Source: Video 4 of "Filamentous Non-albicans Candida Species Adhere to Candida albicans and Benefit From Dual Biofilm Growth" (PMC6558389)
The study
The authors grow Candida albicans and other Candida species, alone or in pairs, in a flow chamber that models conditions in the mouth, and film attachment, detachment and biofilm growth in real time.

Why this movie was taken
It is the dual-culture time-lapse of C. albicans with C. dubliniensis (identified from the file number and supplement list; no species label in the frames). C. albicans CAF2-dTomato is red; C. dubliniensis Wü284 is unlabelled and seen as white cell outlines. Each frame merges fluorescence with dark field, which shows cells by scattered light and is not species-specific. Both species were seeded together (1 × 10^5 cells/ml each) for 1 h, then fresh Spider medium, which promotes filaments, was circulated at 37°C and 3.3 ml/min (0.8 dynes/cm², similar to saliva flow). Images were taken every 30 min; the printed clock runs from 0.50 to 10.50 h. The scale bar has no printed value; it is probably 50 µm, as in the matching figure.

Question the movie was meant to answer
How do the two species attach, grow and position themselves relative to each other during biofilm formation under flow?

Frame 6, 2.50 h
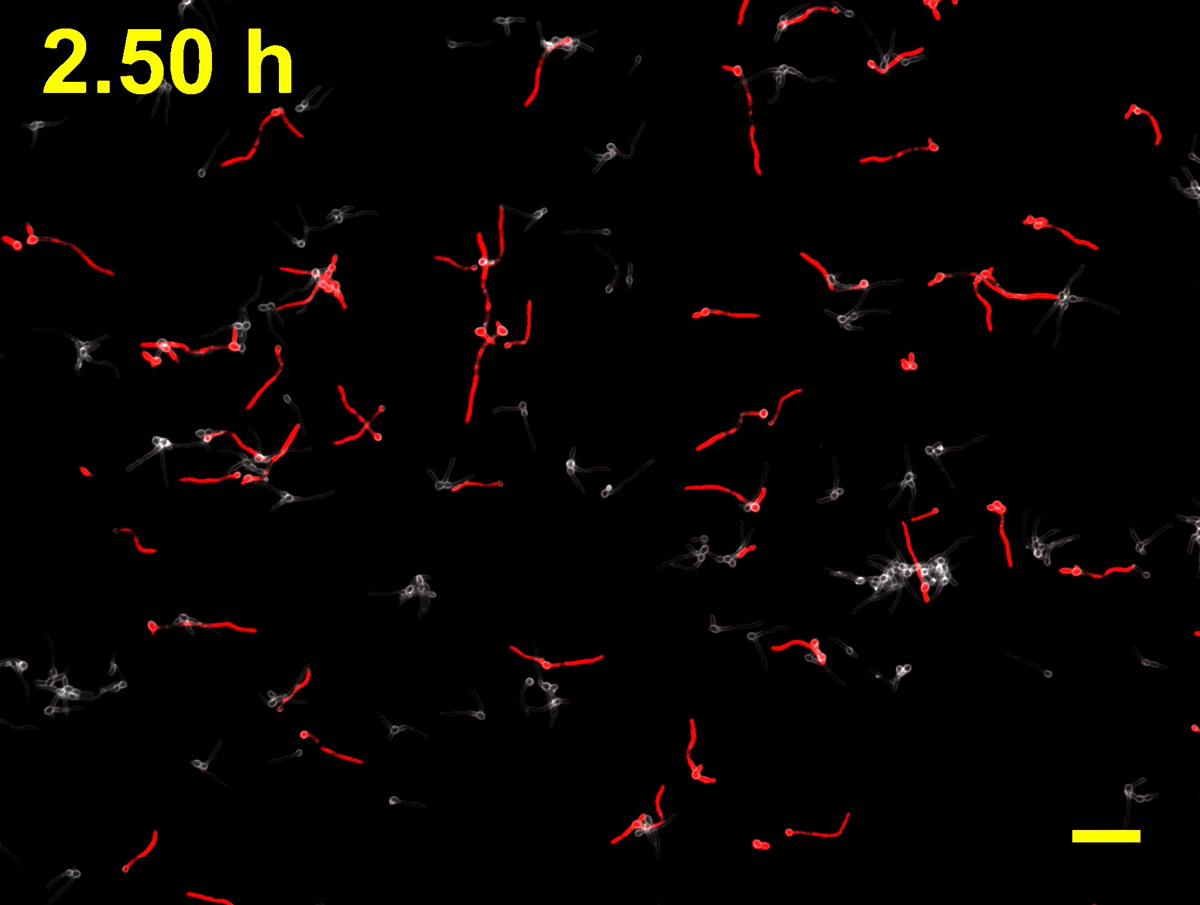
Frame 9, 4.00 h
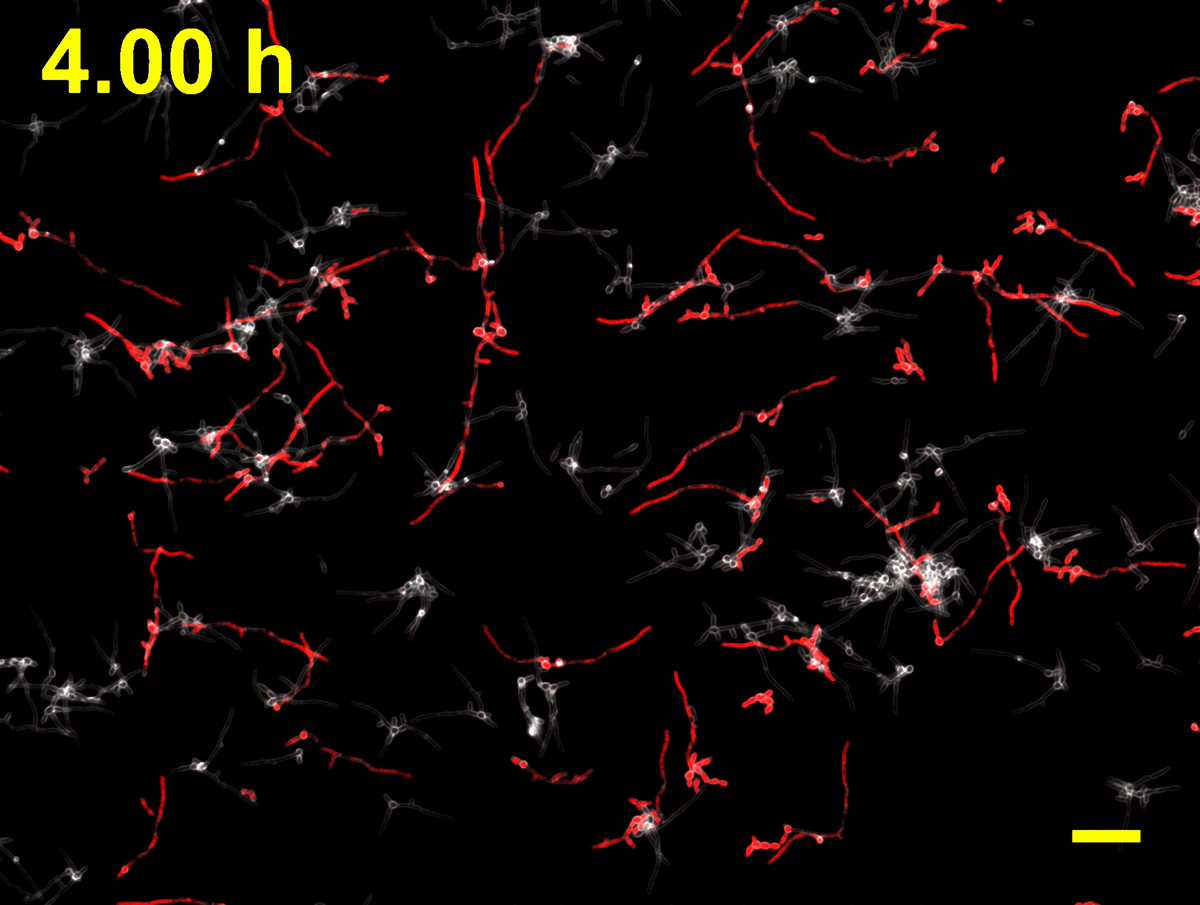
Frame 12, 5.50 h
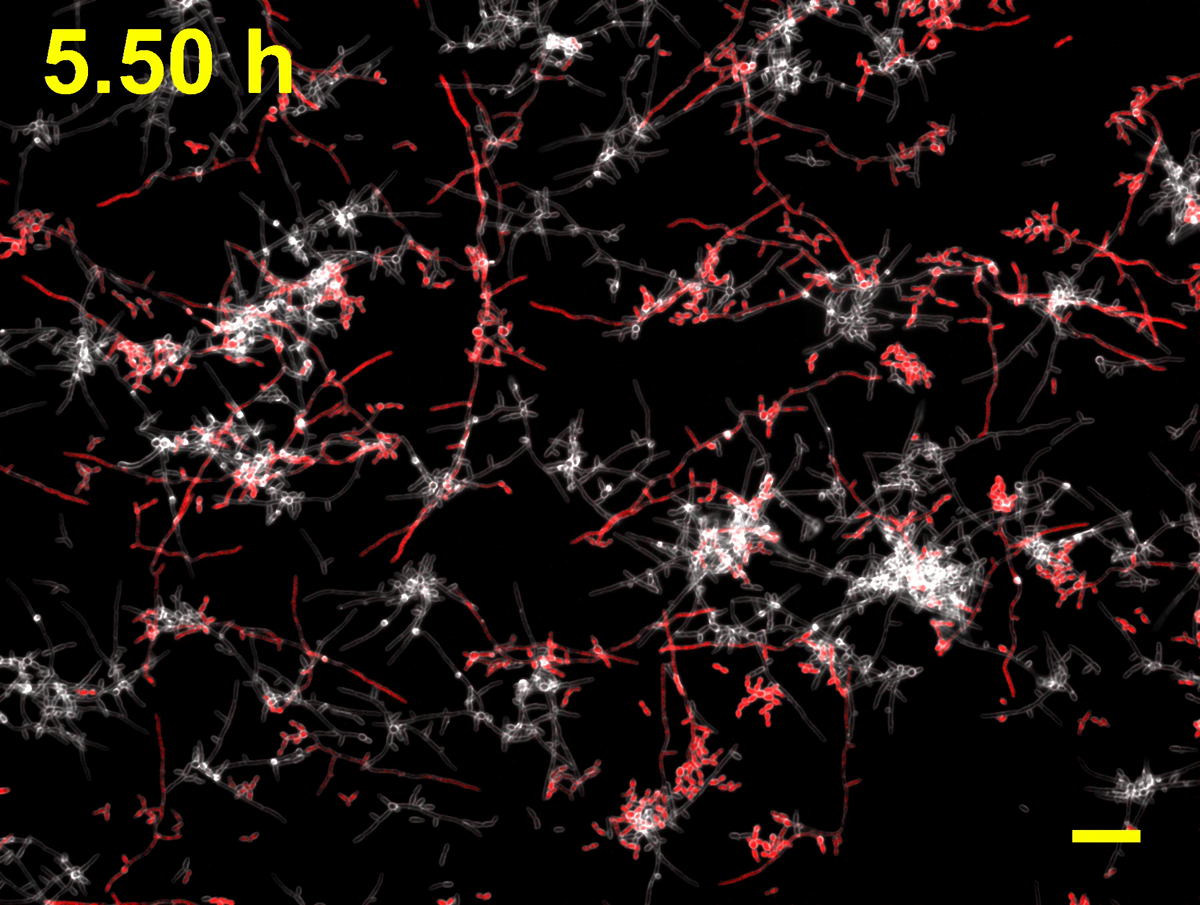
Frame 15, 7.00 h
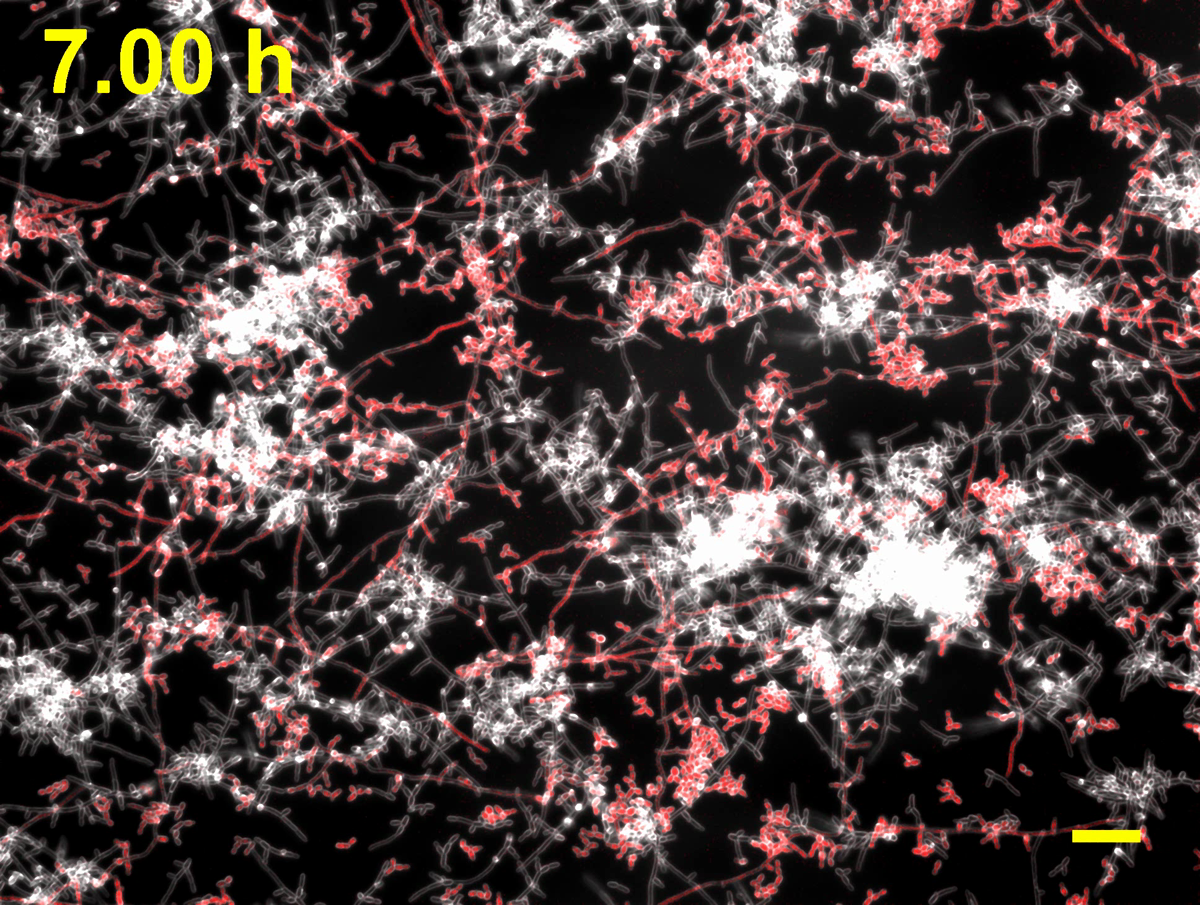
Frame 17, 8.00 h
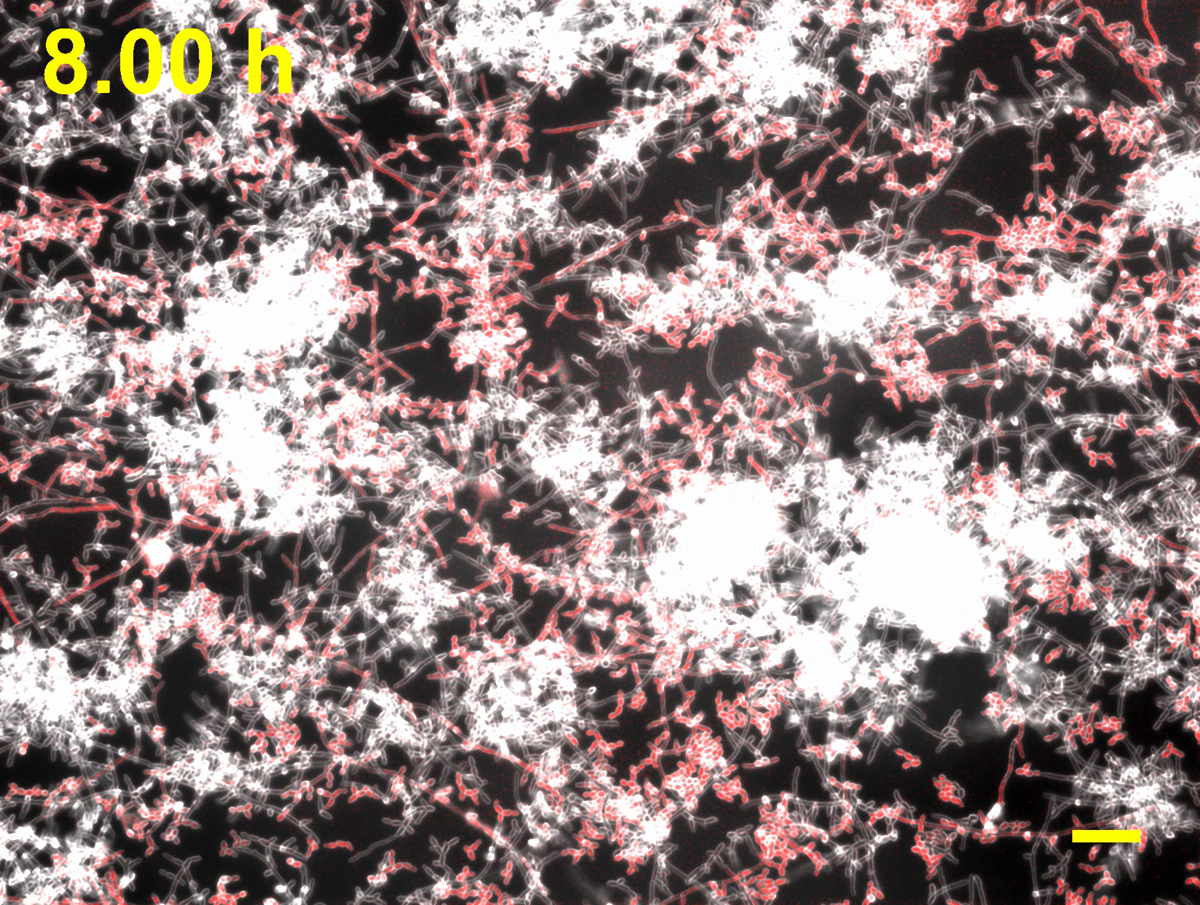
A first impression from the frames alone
C. albicans arriving late on bare surface form lobed groups while older hyphae nearby still extend. Seen: C. albicans cells attached in the first hours mostly make long hyphae. A cell that appears at 3.50 h below the large clumps is already lobed and enlarges as a rosette. Most scattered C. albicans cells visible from about 6.00 h also become short lobed groups, although established hyphae still lengthen at 7.00–8.00 h under the same flow. Inference: the choice may depend on a cell's history (for example, origin as a shed lateral yeast) as well as on the medium. A uniform signal acting only on new germ-tube initiation, while leaving committed tips running, would also fit. A founder present at 0.50 h became a rosette, so arrival time is not a complete explanation.

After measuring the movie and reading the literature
Late-arriving Candida bud while old hyphae keep growing
In one flow-chamber movie, Candida albicans cells that settle after about four hours mostly bud into short lobed groups while a filament started earlier keeps extending at a steady speed nearby, and some early settlers do both at once, so arriving late is not by itself the cause.

Three tests the claim needs were not possible: lineage tracing, medium swaps and blinded scoring. What follows is morphology; the cause is untested.

The observation holds in this movie. C. albicans that settled early mostly made long hyphae; cells landing after about 4 h made short lobed groups. Late arrivals lengthened by a median 10 px in an hour (n=9) against 27 px (n=24), p=0.005, while both doubled in area. They were growing, not stalled. At 1.5 h the difference (24 px, n=4, against 42 px, n=19) is not significant, because late cells soon touch neighbours; long cells touch sooner, which may exaggerate the effect. By eye 0 of 14 late arrivals formed a long hypha. One older hypha advanced 22-27 px each half hour from 4.0 to 7.0 h without slowing.

The first reader's key cell is weak evidence: absent at 3.00 h and already about four cells at 3.50 h, it probably landed preformed.

Arriving late is not required. In at least 7 of 28 windows around early founders, a cell carrying a hypha also put out lobed chains from its mother cell by 4.5 h; at least 3 showed none and many were unreadable. The better description is that old tips continue while new growth often starts as buds. It is a tendency: some late branches extend as filaments. The pattern is visible in C. albicans alone and with C. tropicalis, but measured support there is thin.

Published work supplies two explanations. Hyphal initiation and maintenance are separate steps; farnesol blocks the first, and in poor medium initiation needed cells from a saturated culture. Seeded cells may have had that history (inferred; the flow inoculum's growth phase was not checked), while dividing daughters would not. The medium is also filtered and recirculated, so signals could build up. Both of the first reader's ideas are plausible and anticipated; the movies cannot choose. Some late C. dubliniensis cells send out narrow filaments, but too few were tracked to claim a species difference.

The paper reports blastospores after 7-8 h, suggests farnesol represses C. tropicalis, and shows short red cells uncommented in Figures 4 and 6 and Supplemental Figure 3; Figure 5 stops at 4 h. The same group described colonies seeded from upstream and lateral yeast and pseudohyphae, and others describe hyphal tips extending while lateral yeast are released. This is a single-cell illustration of known behaviour.

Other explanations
1. Ordinary biofilm time-course: late cells are the blastospores the paper reports after 7-8 h. Likely contributor, about 60%; overlaps with the best explanation, but lobed growth starts by 3-4.5 h here.
2. Accumulated farnesol, acid or nutrient loss acting on initiation only. For: recirculation; one steady old tip; the authors invoke farnesol for C. tropicalis. Against a uniform block: some late C. dubliniensis arrivals extend narrow filaments, though species may differ in sensitivity. About 35% as main cause. No movie tests it.
3. Lineage memory of shed yeast. No cell traced from birth to landing; unshed mother cells also bud lobed. About 10% as sole cause.
4. Late cells are preformed pseudohyphal fragments. Likely for the 3.50 h founder, not for the 1-2 cell arrivals at 5-6 h. About 20%.
5. Effect of C. dubliniensis. Not required: seen in monoculture Video 1, though few late cells were trackable there.
6. Artefact (drift, threshold, saturation, merging). Drift nil; merging cuts n and could bias toward compact groups, since long cells collide sooner. About 10% for the size of the effect, under 5% for its existence.

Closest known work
Nearest: PMC3139633 (opened, passages): initiation and maintenance of hyphae are separable; farnesol blocks initiation; poor medium needs a saturated inoculum. Same: initiation lost while maintenance lasts. Differs: liquid culture, not single cells landing under flow.
PMC5715965 (opened, passages): same group's flow cell; new colonies from upstream-detached cells; surface hyphae branch and bud yeast and pseudohyphae. Differs: no early/late comparison in the passages found.
PMC6106089 (opened, passages): hyphae release lateral yeast while apical segments extend; dispersed yeast keep a biofilm-like transcriptome. Differs: germination after resettling not in the passages found.
PMC6707306 (opened, passages): dispersed cells arise mainly from lateral yeast; detachment largely independent of density.
PMC9239257 (abstract only): vesicles stop filamentation and promote pseudohyphae.
Left as new: only the side-by-side single-cell timing in this flow chamber.

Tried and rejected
Drift: none. Late arrival as the only cause: rejected (7 of 28 founder windows). Partner species as required: rejected by eye in Video 1. Measurements against or not supporting: main movie 1.5 h length test p=0.14 (n=4 late); Video 5 1 h test p=0.17 and 42% of early arrivals at or below the late median; path/sqrt(area) separates early and late in the main movie (2.43, 1.70) but not in Video 5 at 1 h (1.64, 1.73); Video 1 has 2 late arrivals per window, one with a 35 px gain at 1 h; founders without lobes. Species difference not claimed: late C. dubliniensis in the main movie gained 25 px (n=3) and 16 px (n=1) at 1 h against 22 px (n=4) and 12 px (n=3) for C. albicans; in Video 2 late arrivals gained 21 px in 1.5 h (n=6) against 35 px at frames 32-36 (n=6). Checks failed; a check was empty. A long red filament appearing at 6.5 h probably moved in and was not counted.

